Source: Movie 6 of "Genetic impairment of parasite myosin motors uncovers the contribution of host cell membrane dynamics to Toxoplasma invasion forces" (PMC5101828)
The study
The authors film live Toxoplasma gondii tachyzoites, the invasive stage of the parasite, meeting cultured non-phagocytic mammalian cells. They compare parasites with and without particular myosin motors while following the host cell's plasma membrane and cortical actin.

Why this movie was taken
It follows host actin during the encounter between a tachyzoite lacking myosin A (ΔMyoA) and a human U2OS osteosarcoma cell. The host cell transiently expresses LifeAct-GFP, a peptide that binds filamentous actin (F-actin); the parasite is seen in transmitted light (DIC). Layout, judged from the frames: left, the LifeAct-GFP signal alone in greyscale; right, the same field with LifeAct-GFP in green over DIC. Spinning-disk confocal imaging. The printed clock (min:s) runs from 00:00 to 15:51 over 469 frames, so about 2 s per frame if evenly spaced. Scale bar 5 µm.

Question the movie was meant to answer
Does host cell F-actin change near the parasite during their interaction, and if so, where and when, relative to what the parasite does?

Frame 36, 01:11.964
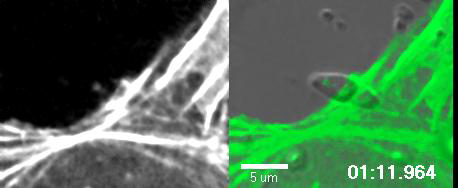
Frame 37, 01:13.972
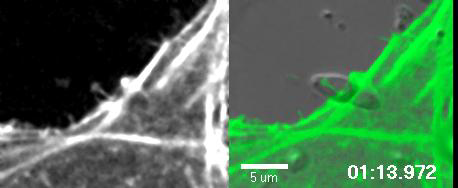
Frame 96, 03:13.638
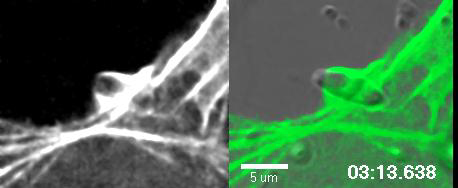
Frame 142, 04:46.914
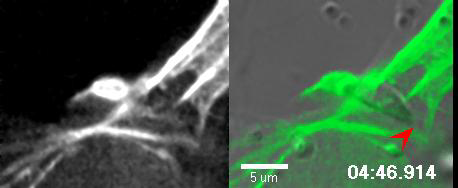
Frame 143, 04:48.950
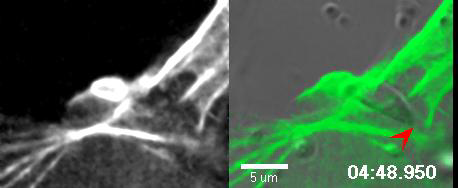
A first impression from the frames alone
Host F-actin encloses the parasite's free end before the main inward advance. Seen: two LifeAct-rich arms extend from opposite flanks of the neck, form a collar by 03:14 and a closed outline by about 04:00. The free end hardly moves in this time. The inner end then advances about 3 µm, mostly after 04:16. Established: normal tachyzoite entry is driven by MyoA and does not need the host to engulf the outer body. Inference: the host makes a macropinocytosis- or phagocytosis-like enclosure around a stalled parasite, and this enclosure could capture it or help push it in. Order does not prove cause, and there is no control parasite here.

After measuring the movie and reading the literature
Host cell actin wraps parasite before entry
When a Toxoplasma parasite lacking its invasion motor stalls halfway into a cell, the host cell's actin grows over the part left outside and the main inward movement comes after; the source paper already shows and explains this very event.

A tachyzoite without myosin A can form its junction but enters slowly. In Movie 6 one such parasite sits half inside a U2OS cell. Host F-actin arms rise from both sides of its neck and run along the outer body. By frames 118-122, about four minutes in, they meet over the free end. An enclosed lumen is first detected at frame 120 and almost gone by frame 140. The inner tip, nearly still for the previous minute, advances about 3 µm over frames 124-142 (read by eye and from the authors' arrowhead). The outer edge turns inward at frame 122. Reference fibres are steady through the window. The observation is correct, though the arms start before frame 76 and closure is known in one plane only.

Tests that could not be run: closure in three dimensions, a MyoA-positive LifeAct control, and blocking host actin after closure. Cause is therefore untested here.

Wrapping of the outer body is seen in 4 of 4 LifeAct entries, Movies 6 to 9. Closure before the main movement is seen in 2 of 4, Movies 6 and 9. In Movie 9 the free end moves 2.3-2.7 µm outward as the actin front climbs, then turns inward 4-31 s after the front arrives, whichever axis or threshold is used. Three results count against a simple closure switch. In Movie 9 the inner tip hardly moves and the neck travels instead. In Movie 8 no clean reversal was found. In the failed entry of Movie 20 a closed-looking actin loop forms near the apex without entry. Movie 5 parasites, which keep MyoA, show no outer wrap, but with a membrane marker only.

The interpretation is partly supported. That host actin helps comes from the paper's drug tests: entry nearly vanishes when host actin is poisoned, while PI3K and myosin II inhibitors do not reduce it. The vacuole excludes dextran and carries ROP2, so only early steps resemble macropinocytosis. That the shell pushes is inference.

None of this is new. Figure 2h is this same movie, with arrows on the converging arms and on the advance; Figure 3 shows Movie 9 and a cartoon of ruffles pushing the parasite through the junction. Searches found no closer separate report. What I did not find stated is the short lag between closure and reversal, clear in one movie. I score it low.

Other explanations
1) Residual parasite-driven late advance, the pocket only preventing slip-back: about 0.1. For: order is not cause, and neck migration with a still inner tip in Movie 9 would fit. Against: host actin poisons nearly abolish entry, though bulk uptake does not isolate this step. 2) False closed ring from one plane, saturation or drift: about 0.05 as a full explanation. For: saturated display, one plane, about 0.4 µm field drift by frame 118; Movie 20 shows a closed-looking loop is not proof of engulfment. Against: lumen closed at several thresholds, steady reference fibre, repeat in Movie 9. 3) Myosin II squeezing by the shell: about 0.1. For: lumen shrinks as the tip advances. Against: blebbistatin and ROCK inhibition do not reduce entry and tend to raise it (1.45-1.90 fold in Fig 5a; single-assay blebbistatin P=0.10, NS, in Fig S1a). 4) True macropinocytosis or phagocytosis: <0.05. Against: dextran-negative, ROP2-positive vacuole and RON4 ring. 5) General host response to any attached parasite: untested with actin; Movie 5 shows no outer wrap with a membrane marker.

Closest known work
Nearest: PMC5101828, the source (opened): same movie, event and explanation; left over is only a measured lag in one movie. PMC4316648 (opened by passages): junction anchored to host cortex; notes proposed membrane projections in Plasmodium entry; no actin pocket in the passages read. Listings only, not opened: PMC3954763 (MyoA important but not essential), PMC4536160 (plasticity in invasion proteins), PMC3669402 (siRNA screen, host actin regulators needed for entry).

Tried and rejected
Parasite outer end in Movie 6 after closure: not trackable under the saturated overlay. First Movie 9 front fit failed through a doubled panel offset, rerun, then varied over 3 axes and 4 thresholds. Movie 9 front near frames 137-153 jumps with display changes, so its speed was not used. Movie 8: DIC halo goes from y=58 to 52 outward by frame 85, fit break at 88, but the later track wanders (48-56) and heads outward again, so the reversal was not accepted; front minimum 59 against halo 52. Angular coverage not used to date closure. My first statement on Movie 20 was too simple: closer frames show a closed-looking loop at frames 56-96 near the apex, consistent with the paper's tunnel, though apex versus outer body cannot be fully separated in one plane.

